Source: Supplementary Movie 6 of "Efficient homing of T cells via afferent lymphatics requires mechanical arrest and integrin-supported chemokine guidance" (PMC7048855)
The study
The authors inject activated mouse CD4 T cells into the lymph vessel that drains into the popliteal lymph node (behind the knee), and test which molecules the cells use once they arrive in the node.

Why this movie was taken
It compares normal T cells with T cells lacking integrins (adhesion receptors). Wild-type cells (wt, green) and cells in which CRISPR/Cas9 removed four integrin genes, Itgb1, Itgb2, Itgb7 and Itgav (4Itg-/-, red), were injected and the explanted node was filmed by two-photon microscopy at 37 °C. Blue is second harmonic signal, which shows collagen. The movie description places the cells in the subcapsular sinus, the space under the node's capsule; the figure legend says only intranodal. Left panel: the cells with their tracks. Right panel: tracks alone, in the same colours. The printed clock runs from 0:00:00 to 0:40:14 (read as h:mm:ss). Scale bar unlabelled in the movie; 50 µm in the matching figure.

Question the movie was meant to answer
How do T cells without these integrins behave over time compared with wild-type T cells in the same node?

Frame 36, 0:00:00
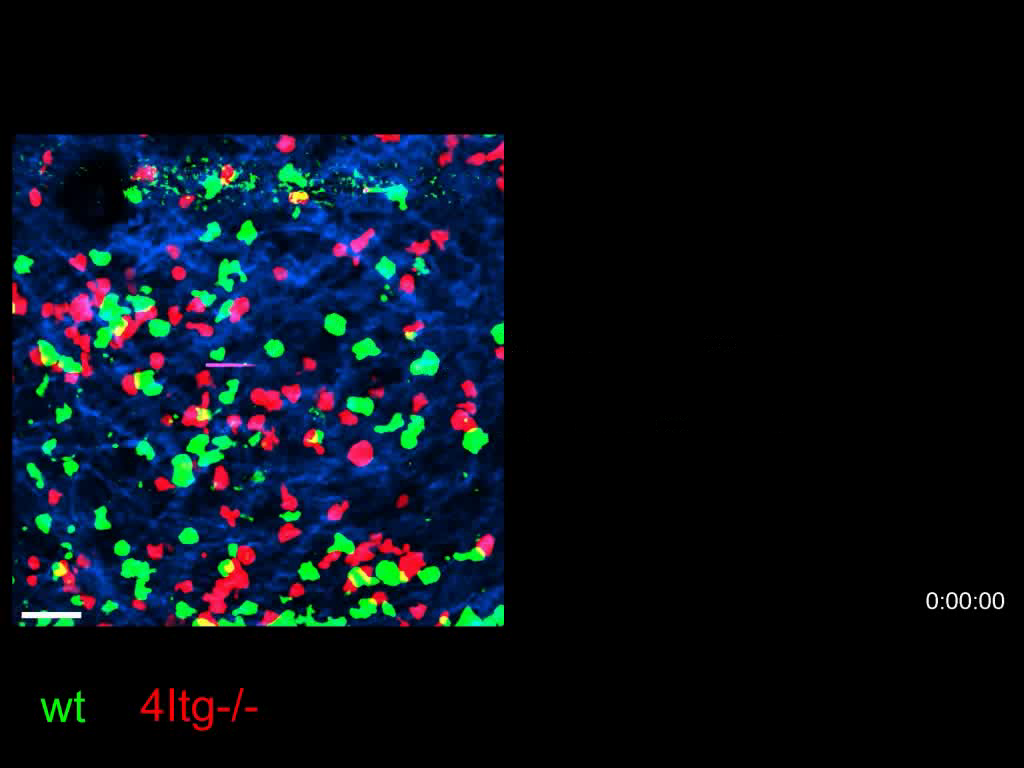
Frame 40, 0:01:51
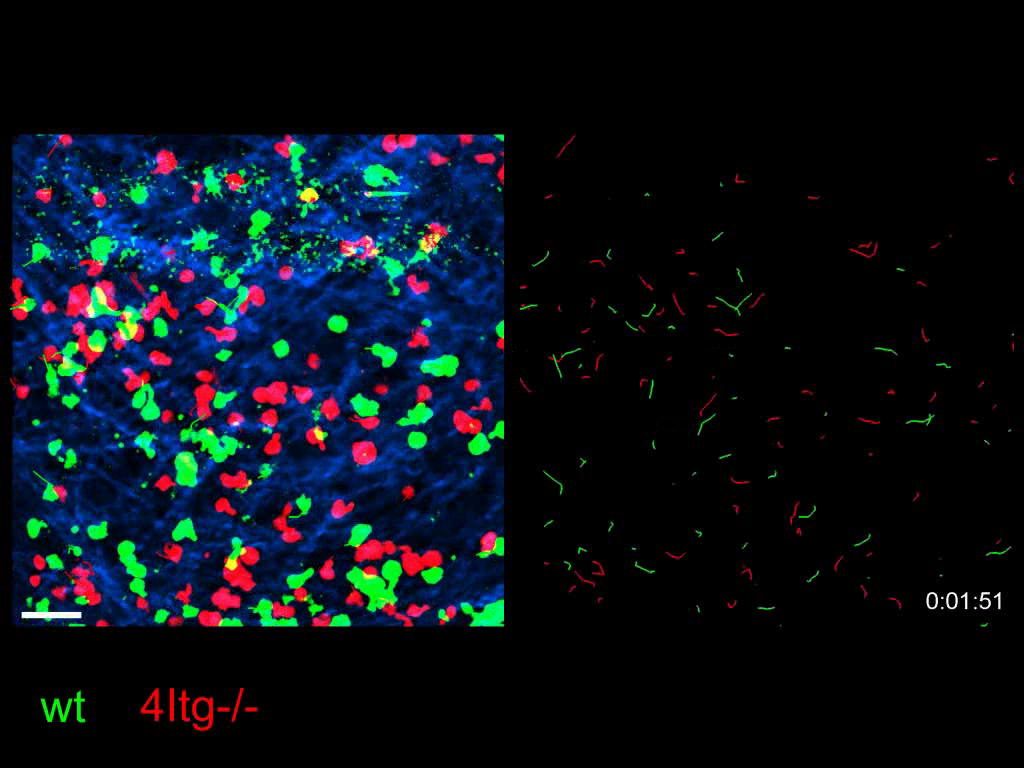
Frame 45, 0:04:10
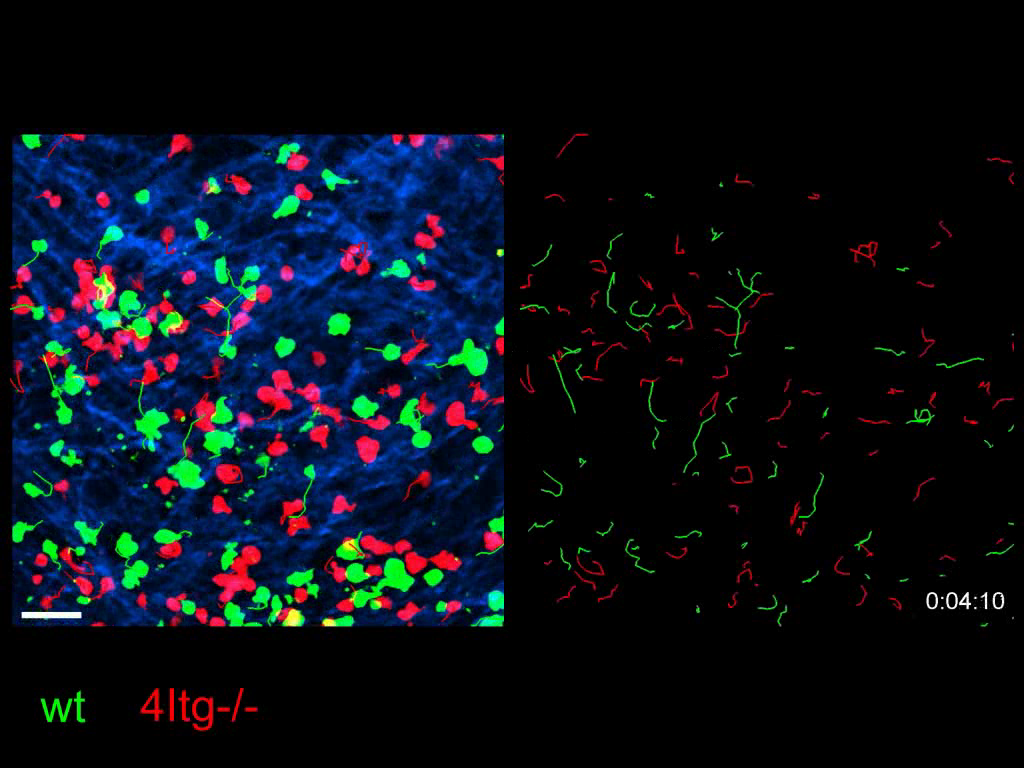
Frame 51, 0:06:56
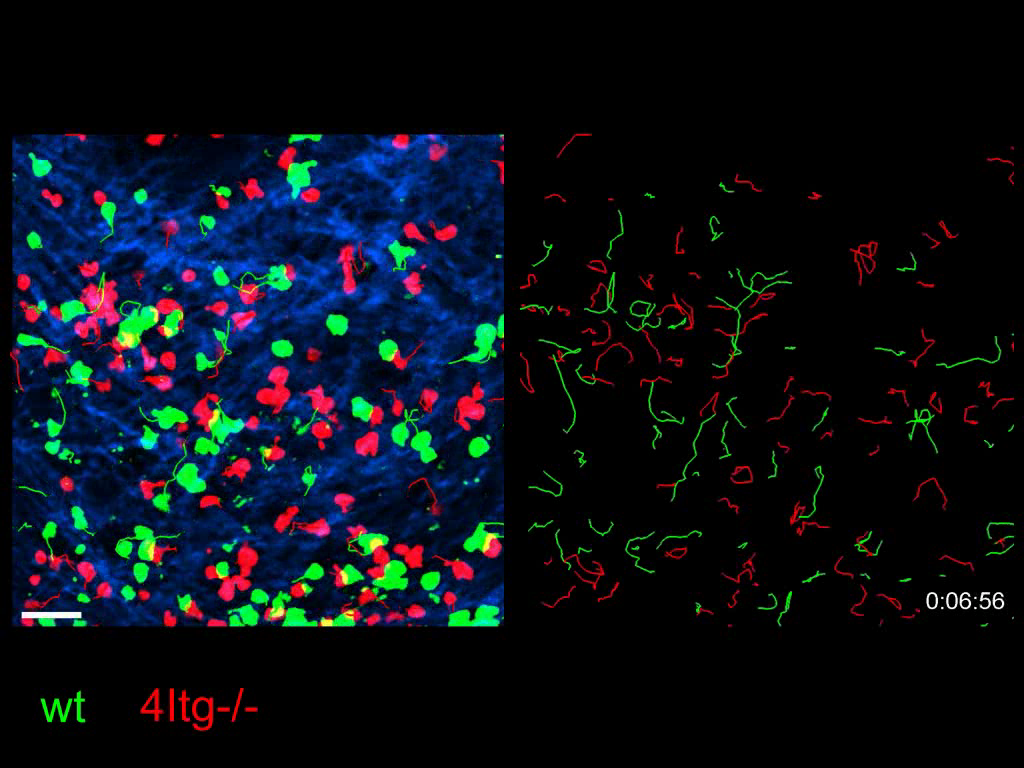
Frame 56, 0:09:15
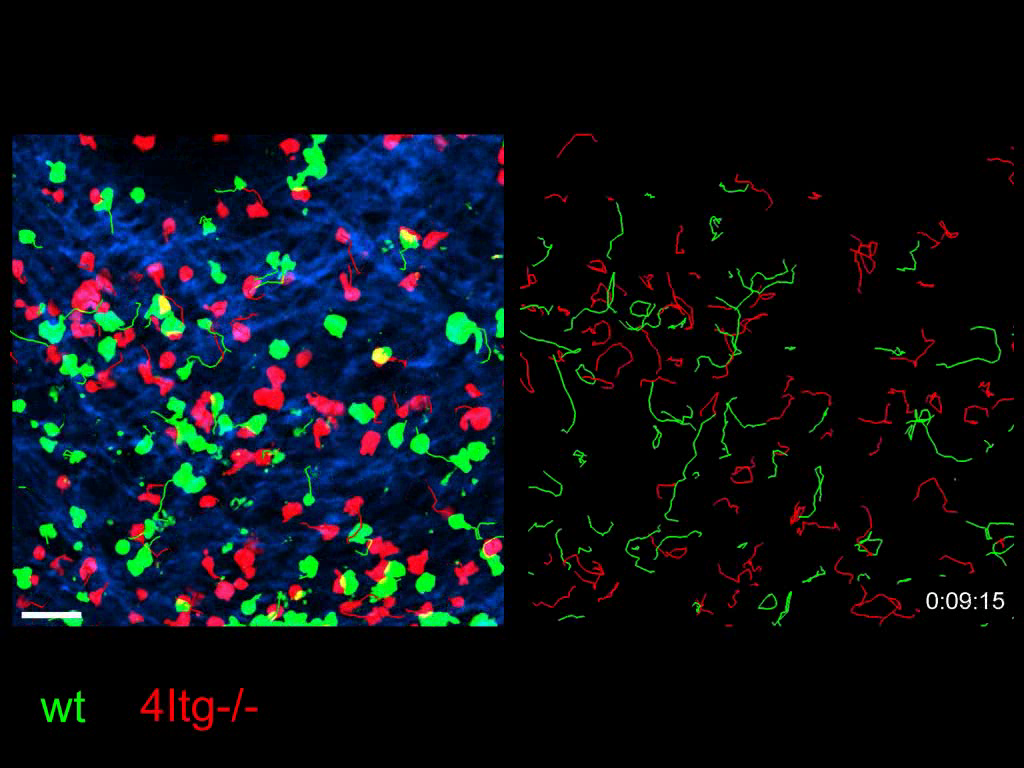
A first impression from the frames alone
Integrins may set how often a run happens rather than how fast it is. The approximate tracking in the summary gave bursts above 8 µm/min for about 14% of wild-type time and 3% of mutant time, at similar burst speeds, while mean speed differed only modestly. Seen: some mutants run 25-35 µm at wild-type-like pace (about frames 99-105), while most stay local and keep reshaping. Inference: the motor and peak speed survive, and integrins gate the switch into a run or its duration. Mean speed hides this. Incompletely edited cells could also explain the running mutants.

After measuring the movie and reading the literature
Rarer fast runs mostly reflect general slowing
In one movie, T cells labelled as lacking integrins spent about a quarter as much time moving fast as the normal cells beside them, but slowing every normal-cell movement by about 30% gives nearly the same picture up to moderate speeds, so the movie does not show that integrins control when a run starts; the paper also disagrees with itself about which colour is the mutant.

In this lymph node, cells labelled normal (green) and integrin-lacking (red) crawl side by side. The first reader noticed that the mutants rarely run fast but seem to run at normal speed when they do, and suggested that integrins decide when a run happens rather than how fast it is.

What could not be tested comes first: depth motion, other nodes, and integrin staining of the runners. All strong evidence is from one movie.

The observation holds. In 166 green and 208 red track segments, green spent 16% of the time above 8 µm/min and red 4%, at 10.2 and 9.5 µm/min. The direction survives drift, region, time, size and tracking checks; the authors' drawn tracks show it more mildly. Two other movies point the same way with overlapping intervals.

The interpretation is not supported. Speeds chosen by a threshold sit just above it, so 'similar burst speed' is nearly guaranteed. Slowing every green movement by the overall ratio, 0.70, predicts 3.3% of time in bursts at 9.0 µm/min, with run starts and durations almost equal to red's. A model in which only switching differs loses to one in which only speed is scaled in 54 of 59 resamplings; simulated gating and scaling were each recognised in 4 of 4 trials. With all parameters free, red run speed is 0.78 of green.

Uniform slowing is not the whole story either. Red has more very fast steps than it predicts (1.4% against 0.4% above 10 µm/min), the free model gives red a smaller run share (0.50 against 0.61), and the gap widens during the movie. Tracking noise may explain part of this; a smaller gating effect remains possible. Unedited cells are unlikely: the sorted population was 99.9% integrin-negative. Loss of integrin friction is a plausible cause, but inferred.

The paper reports slower, less straight mutant tracks as averages per movie. Loss of the high-speed fraction after LFA-1 blockade in lymph node slices is published, although activated cells did not slow there. What remains is a new setting for a known effect.

One caution matters more. Fig. 8e shows this movie's opening field in the same colours but calls red the control, and the vector description agrees with the figure. Movie 7 conflicts likewise; for Talin1 the vectors agree with the movie. The plots show mutants slower, which fits the movie's labels, so I keep them, with a 10-15% chance that they are reversed. Only the raw data can settle this.

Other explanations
Given the movie's labels:
1. Pure gating, motor and run speed intact: about 0.05. For: run speed 9.2 in both, start rate halved. Against: 54 of 59 bootstraps and run-speed ratio 0.78.
2. Mixed, general slowing plus fewer or shorter runs: about 0.25. For: items (a), (b), (e) above. Against: scaled-plus-noise data also prefer the free model.
3. Depth, density, size or tracking artefact as main cause: about 0.05. Direction persists by region, time and size; axial motion is lost in projection.
Incompletely edited runners (could coexist with any of these): about 0.03. Supplementary Fig. 9e shows 99.9% integrin-negative and 0.05% positive after sorting. Track-to-track variation above shuffled data occurs in green too. For it: red bursts are concentrated in few tracks (64% in the top 10%).

Separate question, colour labels swapped in the movie: about 0.1-0.15. Fig. 8e shows movie 6's opening field (about frame 37) with the same cells in the same colours but labels Ctrl red, 4Itg-/- green. Supplementary Fig. 9 makes control dTomato and 4Itg-/- eYFP+Cerulean for Fig. 8e,f, agreeing with the figure. Fig. 8f and movie 7 conflict likewise. Fig. 8d and movie 5 conflict too, but there the Supplementary Fig. 10 legend (control eYFP, Talin1 dTomato) supports the movie. So 3 of 3 figure/movie pairs conflict; the vector text sides with the figure in 2 and the movie in 1. For the movie 6 label: Fig. 8e plots 4Itg-/- slower in every pair, and red is the slower colour here. Green cells show no Cerulean-like blue excess (core minus ring -5 vs -1 in red), inconclusive without filter settings.

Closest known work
Nearest: PMC4865483 (Katakai & Kinashi 2016; passages opened). Blocking LFA-1 in lymph node slices cut migration by 30-40%, 'in particular the high-speed fraction (>10 µm/min) and relatively straight movement'. Same: loss of the fast fraction with a similar fall in speed. Differs: antibody, LFA-1 only, paracortex; there resting but not activated T cells slowed. They already propose switching between anchorage-dependent and -independent modes. Left as new: the size of the fast-fraction loss in activated cells lacking four integrin chains, near the sinus, in one movie.
PMC7048855 (source; opened): mean slowing and lower straightness; it cites a ~20% velocity loss in Itgal-/- naive T cells and the clutch model (cited paper not opened).
PMC5647329 (passages opened): intermittent T cell migration in inflamed lung, ROCK needed for high speed and straight motion. Same style of analysis; different molecule and tissue.
Not opened, abstract openings only: PMC7237209, speed coupled to persistence with lasting cell-to-cell variation; PMC10672806, T cell motion statistics; PMC4431811, which reports that labelling dyes alter motility.

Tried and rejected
Drift as cause. Region, time and size confounds. Link distance, isolation and track-length choices: a 6 µm link limit cuts bursts in both colours but keeps the ratio; with tracks of at least 15 frames the scaled prediction is 5.2% against 3.6% seen. Incomplete editing. Blue-channel test for Cerulean, inconclusive. Movies 5 and 7 cannot separate the models. Authors' drawn tracks gave segment counts only, since stationary steps leave no new line. Not run: noise-matched scaling test at cut-offs of 10 and 12 µm/min, and a scaling test separately in each half.

